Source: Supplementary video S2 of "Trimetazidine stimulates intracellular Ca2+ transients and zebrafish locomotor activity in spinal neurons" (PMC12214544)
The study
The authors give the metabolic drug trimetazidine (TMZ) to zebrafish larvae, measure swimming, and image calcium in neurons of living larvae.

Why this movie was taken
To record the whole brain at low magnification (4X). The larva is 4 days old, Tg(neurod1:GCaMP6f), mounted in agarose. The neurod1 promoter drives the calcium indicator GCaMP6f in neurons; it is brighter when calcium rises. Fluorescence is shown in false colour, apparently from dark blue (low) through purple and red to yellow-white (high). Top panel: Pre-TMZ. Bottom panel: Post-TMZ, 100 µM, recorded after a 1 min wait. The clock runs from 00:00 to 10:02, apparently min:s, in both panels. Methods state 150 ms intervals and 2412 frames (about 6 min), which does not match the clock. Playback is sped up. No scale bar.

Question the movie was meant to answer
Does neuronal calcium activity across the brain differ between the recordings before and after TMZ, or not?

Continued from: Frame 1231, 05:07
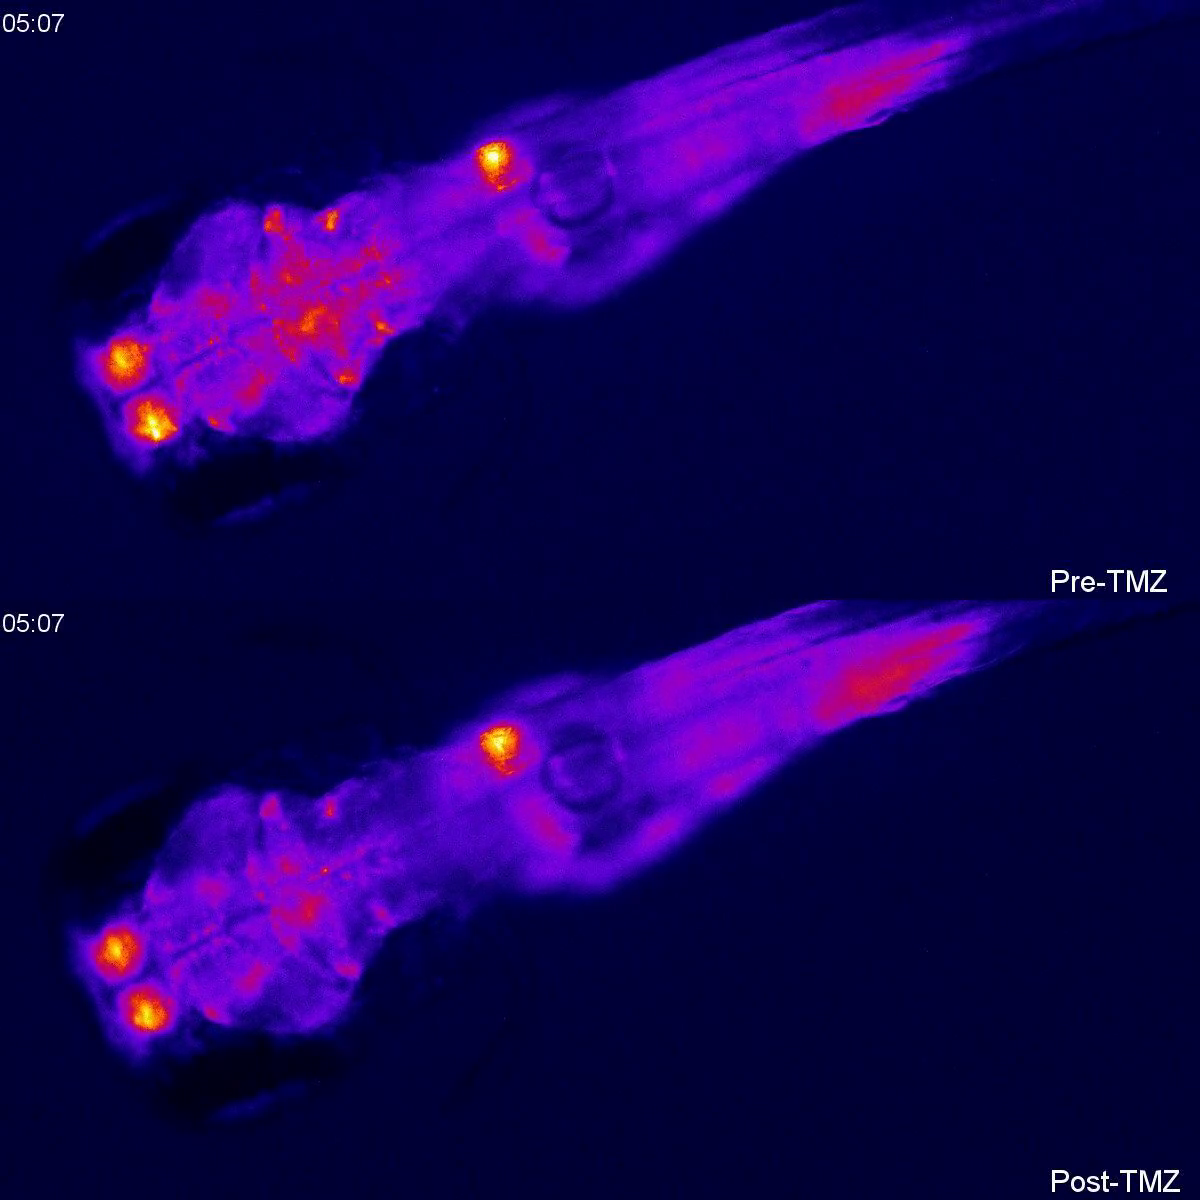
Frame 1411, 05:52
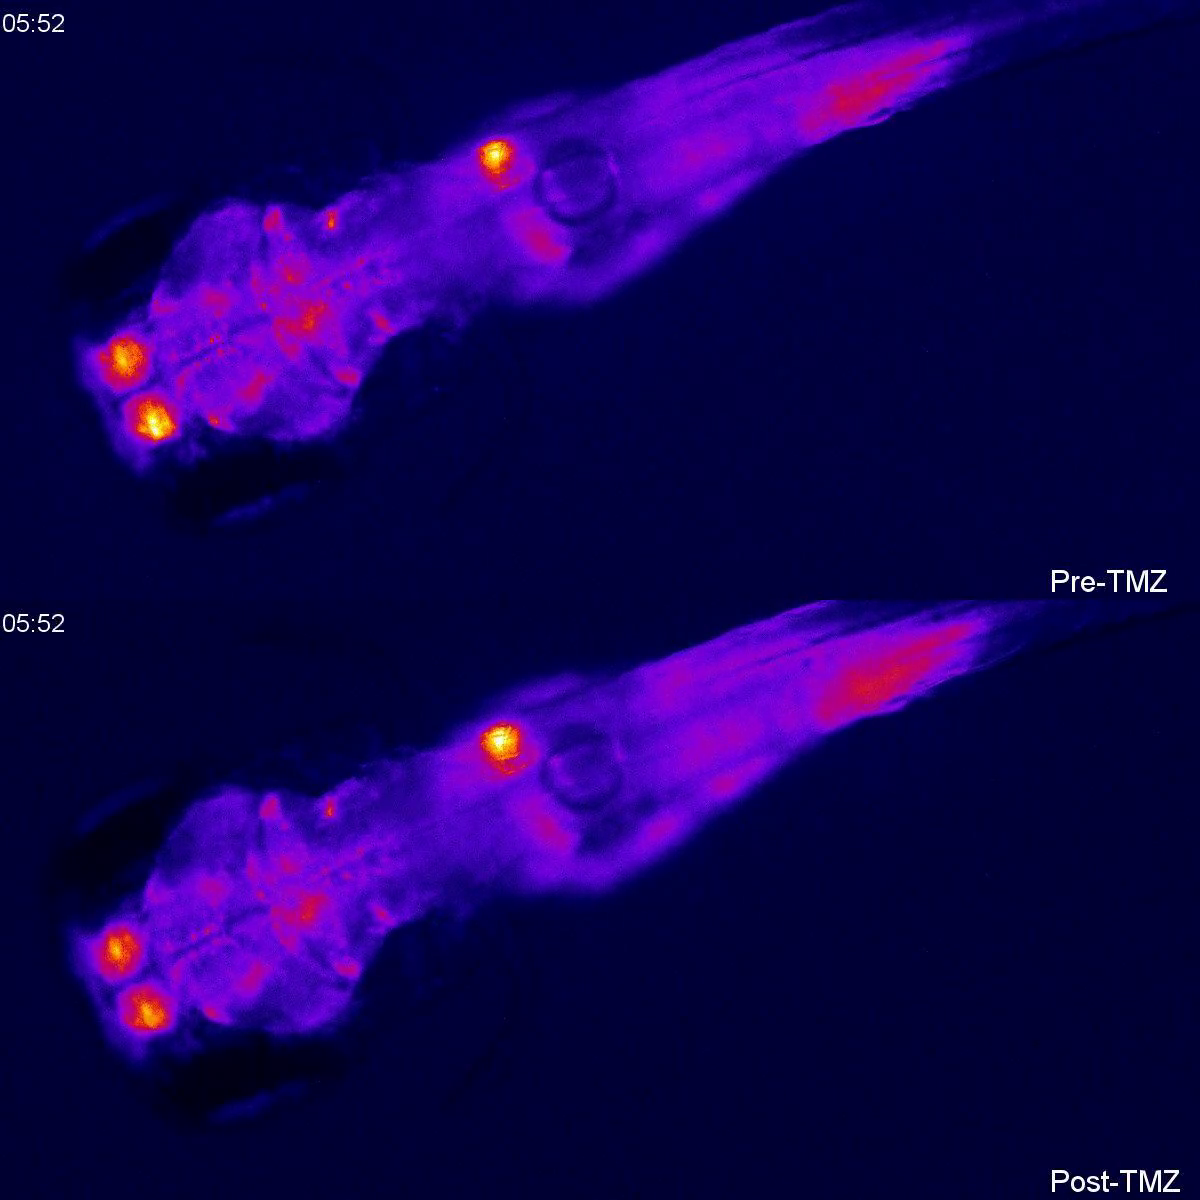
Pre-TMZ, the hindbrain neurons end their third large burst and clear the calcium it let in. By 05:15, GCaMP6f in the hindbrain and rostral cord is within a few per cent of rest, the rear lateral spot on the larva's right, probably a sensory ganglion, keeps about 10%, and the swim bladder and gut have returned to their earlier positions. The hindbrain has now recovered within about eight seconds each time, with only a small rise in the forebrain. Convulsant seizures in larvae instead start in the forebrain and engage every region [PMC6424556], so brief motor commands fit better. The brain then stays at rest to 05:52.

Both presumed olfactory organs are about 10 to 15% brighter around 05:10 to 05:15, then settle. Their sensory neurons may have been stimulated by the movement, but a small focus change after it is as likely.

Post-TMZ, the brain again shows no population event. Its faint pinpoint beside the hindbrain midline has gone by 05:52, which suits brief activity in one cell or noise. With no burst since 03:37, the post-TMZ network is in a pause, but the untreated one paused for longer between 01:07 and 04:23.

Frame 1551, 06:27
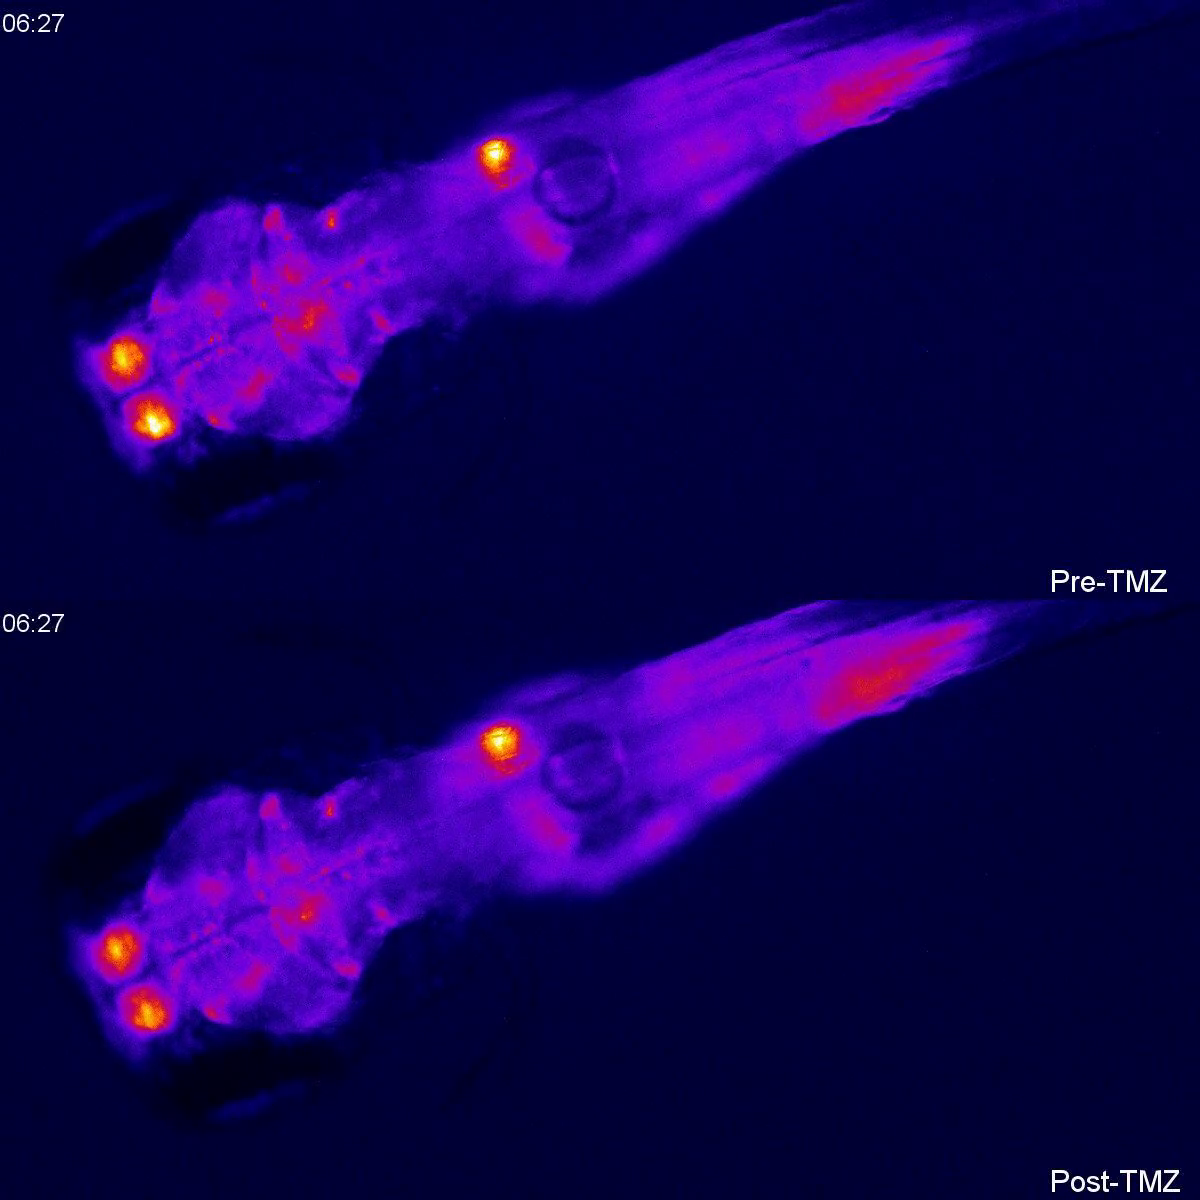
Post-TMZ, hindbrain neurons fire weakly together at 06:11. GCaMP6f rises by about 10% on both sides of the caudal hindbrain and by 6 to 8% in the front lateral spots, probably sensory ganglia, and is close to rest within a few seconds. The swim bladder shows no clear jolt. This is probably a subthreshold recruitment of the motor network, comparable to the weak pre-TMZ event at 04:05, and it shows that partial events occur with or without the drug.

Pre-TMZ, the hindbrain, rostral cord and presumed cranial ganglia show no fourth burst in these 35 seconds, and the sharp, stationary swim bladder and gut give no sign of a struggle. The third burst therefore did not begin a closely spaced series, which supports irregular, spontaneous motor episodes separated by long pauses.

The forebrain, tectal lobes and rear ganglia otherwise hold their resting calcium in both recordings, and the central hindbrain patch post-TMZ keeps the level it reached earlier. In this stretch the treated brain is, if anything, the more active one, so nothing here supports a general silencing by TMZ.

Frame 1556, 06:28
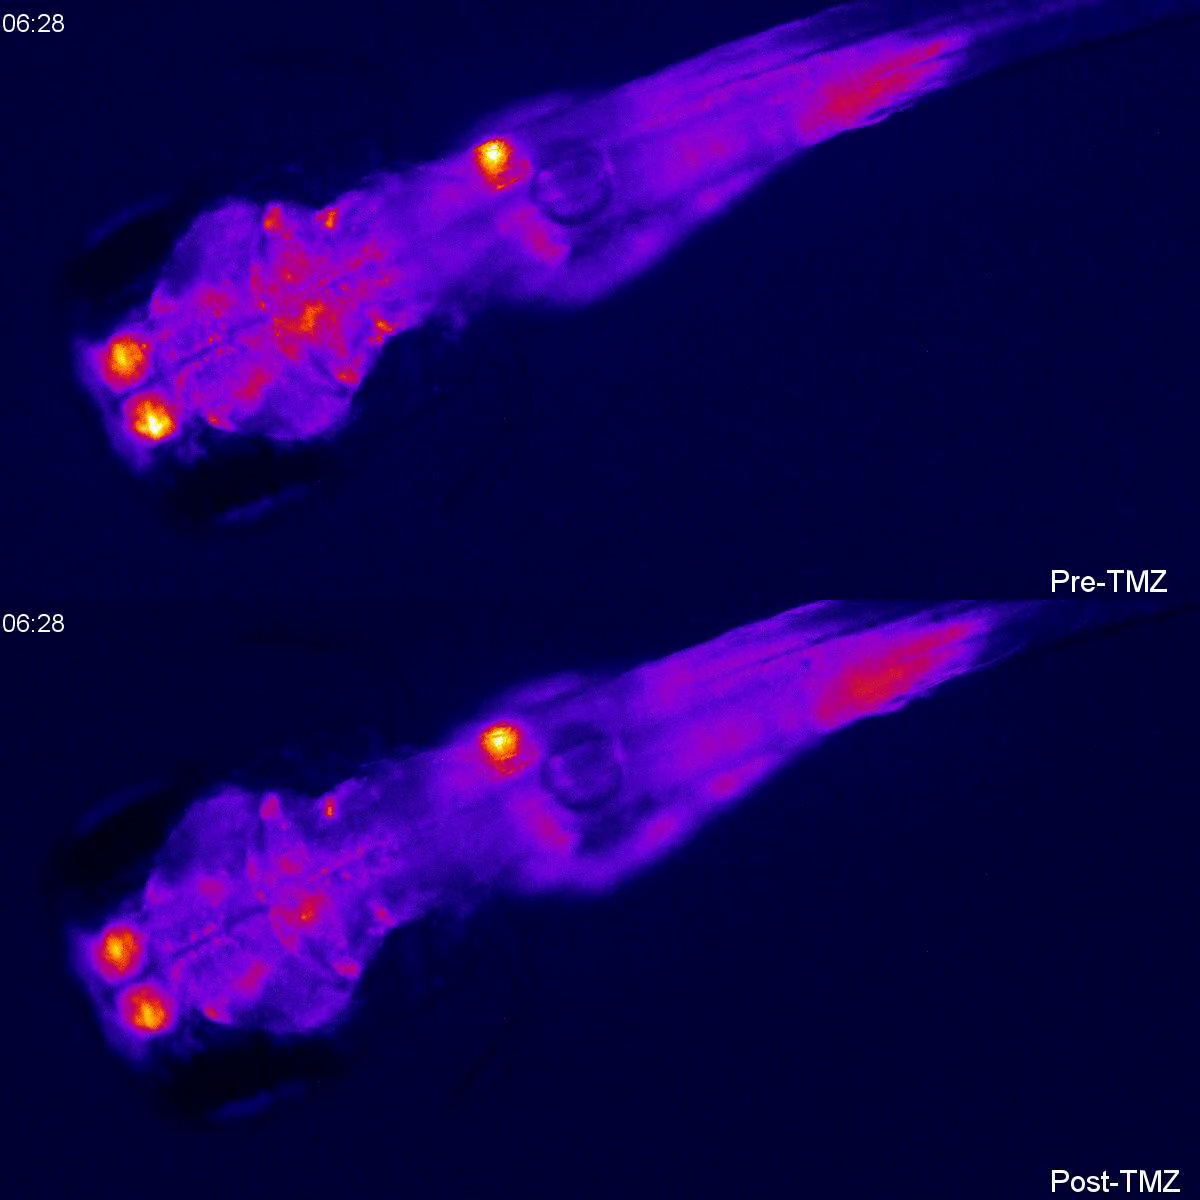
Pre-TMZ, the hindbrain neurons fire together in a fourth large burst, raising their calcium within about a second of rest. GCaMP6f gains about 30 to 40% on both sides of the midline and 30% where the hindbrain meets the spinal cord, slightly less than in earlier bursts; the central hindbrain patch gains about 14%. Both pairs of lateral spots, the probable cranial sensory ganglia, rise by 20 to 40%, while forebrain and tectum gain only about 10%. The presumed olfactory organs stay nearly steady. The swim bladder jolts and the posterior trunk shifts slightly while the head stays fixed, again fitting an attempted swim or struggle.

Recruitment of nearly the same regions each time suggests that one brainstem motor network, probably including reticulospinal neurons, is switched on as a unit. The pauses of about 196, 44 and 81 s fit irregular, spontaneous triggering rather than a pacemaker.

Post-TMZ, neurons stay at their resting level and the trunk does not move. The tally is four large bursts before TMZ against three smaller ones after it. That is no real difference in number; the consistent contrast is in burst strength and in how far the rear ganglia and the body join in.

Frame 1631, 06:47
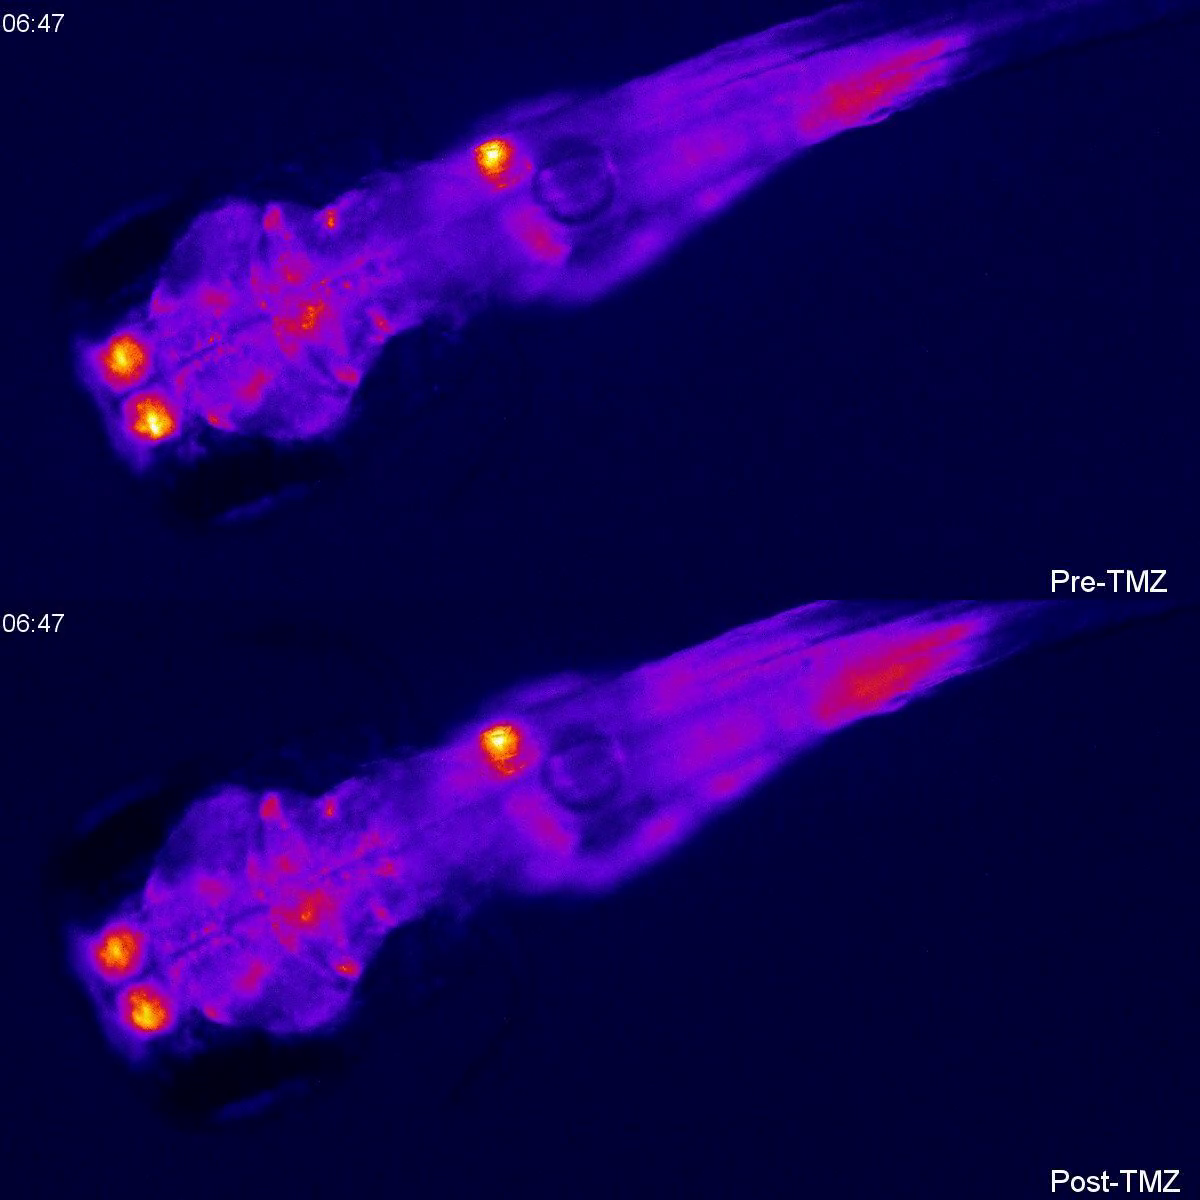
Post-TMZ, hindbrain neurons raise their calcium together in a fourth clear burst. GCaMP6f begins to rise around 06:43, holds about 8 to 17% up on both sides of the hindbrain at 06:45, and climbs to a peak of about 20 to 27% at 06:47, with just over 30% where the hindbrain meets the spinal cord. The front lateral spots, probably cranial sensory ganglia, gain 15 to 20%, but the rear pair shows little gain and the forebrain and tectum change little. The stepwise rise over four seconds suggests firing renewed within one episode. The burst is still weaker than any large pre-TMZ one, and the swim bladder does not shift, so it is motor-like activity without visible movement.

Pre-TMZ, the hindbrain loses most of its fourth burst's calcium by 06:32 and settles over the next ten seconds or so. The rear lateral spots flare again, by nearly 20%, around 06:34 and 06:41, so these cells can fire after the hindbrain has quietened. The central hindbrain patch also stays slightly raised.

Four bursts in each recording show that TMZ has not made recruitment rarer here; bursts after it are smaller and more drawn out.

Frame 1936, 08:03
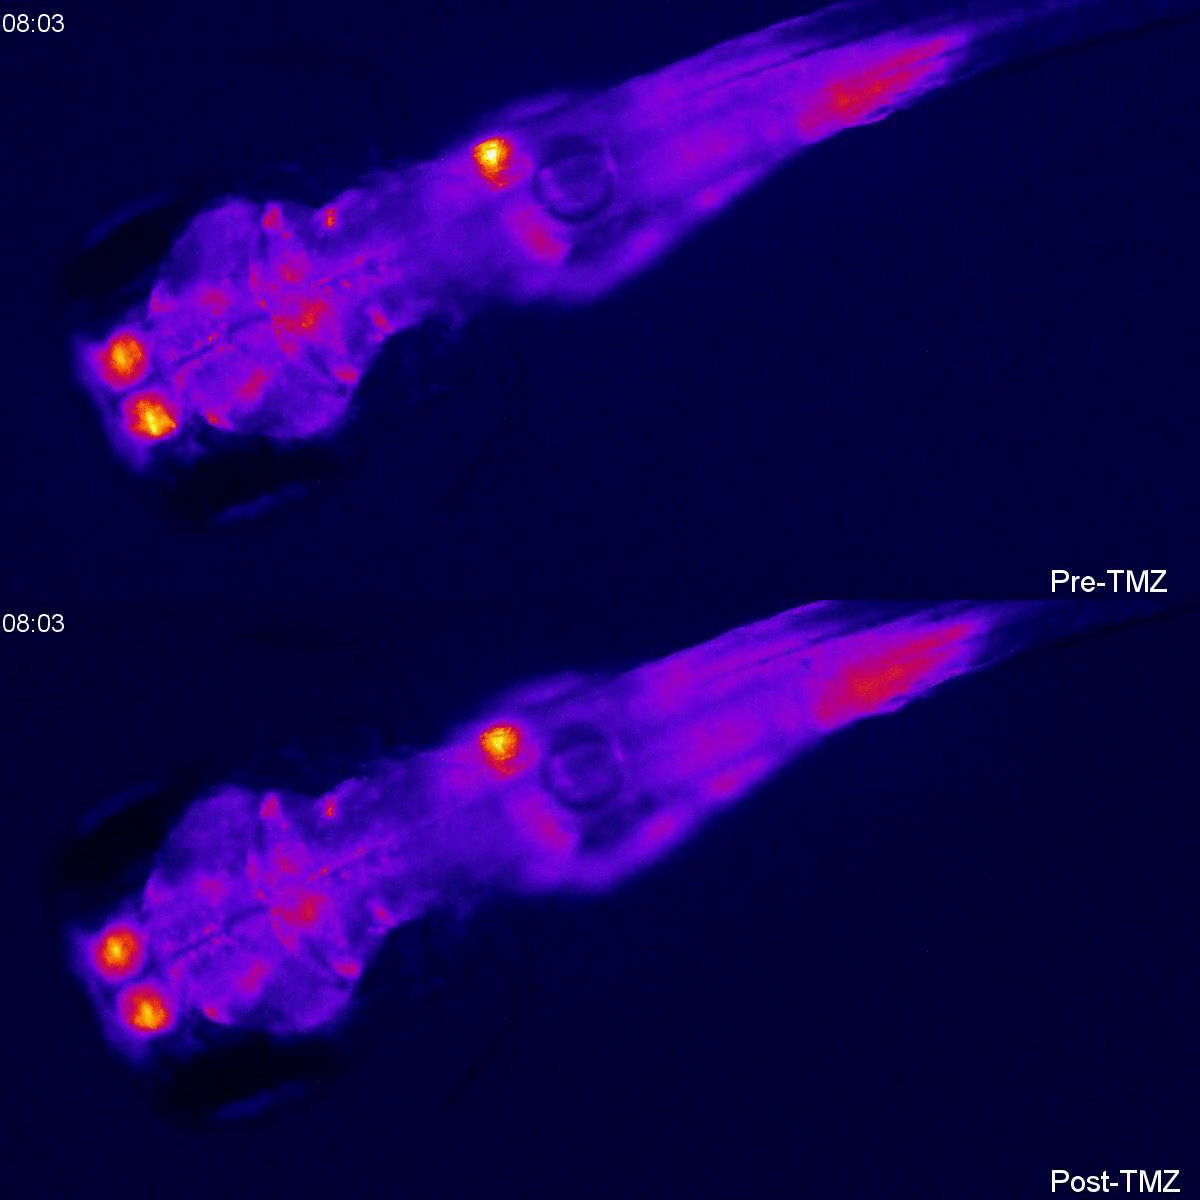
Post-TMZ, the hindbrain neurons end one burst and, at 07:13, fire another. The calcium from the first falls within about four seconds to near rest. In the second, GCaMP6f jumps within about a second by 20 to 30% on both sides of the hindbrain and where it meets the spinal cord, with the central hindbrain patch up 14% and the front lateral spots, probably sensory ganglia, up 12%. The rear pair stays nearly silent. The swim bladder shifts slightly, less than in any large pre-TMZ burst, so a weak swim attempt is plausible.

This burst is sharp like the pre-TMZ ones, and it decays at a similar pace: half the rise is gone in little more than a second and nearly all within about five. Calcium removal, which costs ATP, is therefore not visibly slowed after TMZ.

Pre-TMZ, the brain stays near rest. Its central hindbrain patch, still raised at 06:47, sinks back by 08:03, perhaps the last of the fourth burst's calcium leaving, or a small focus drift. In this minute the treated larva is the more active of the two, as irregular spontaneous bursts would allow.

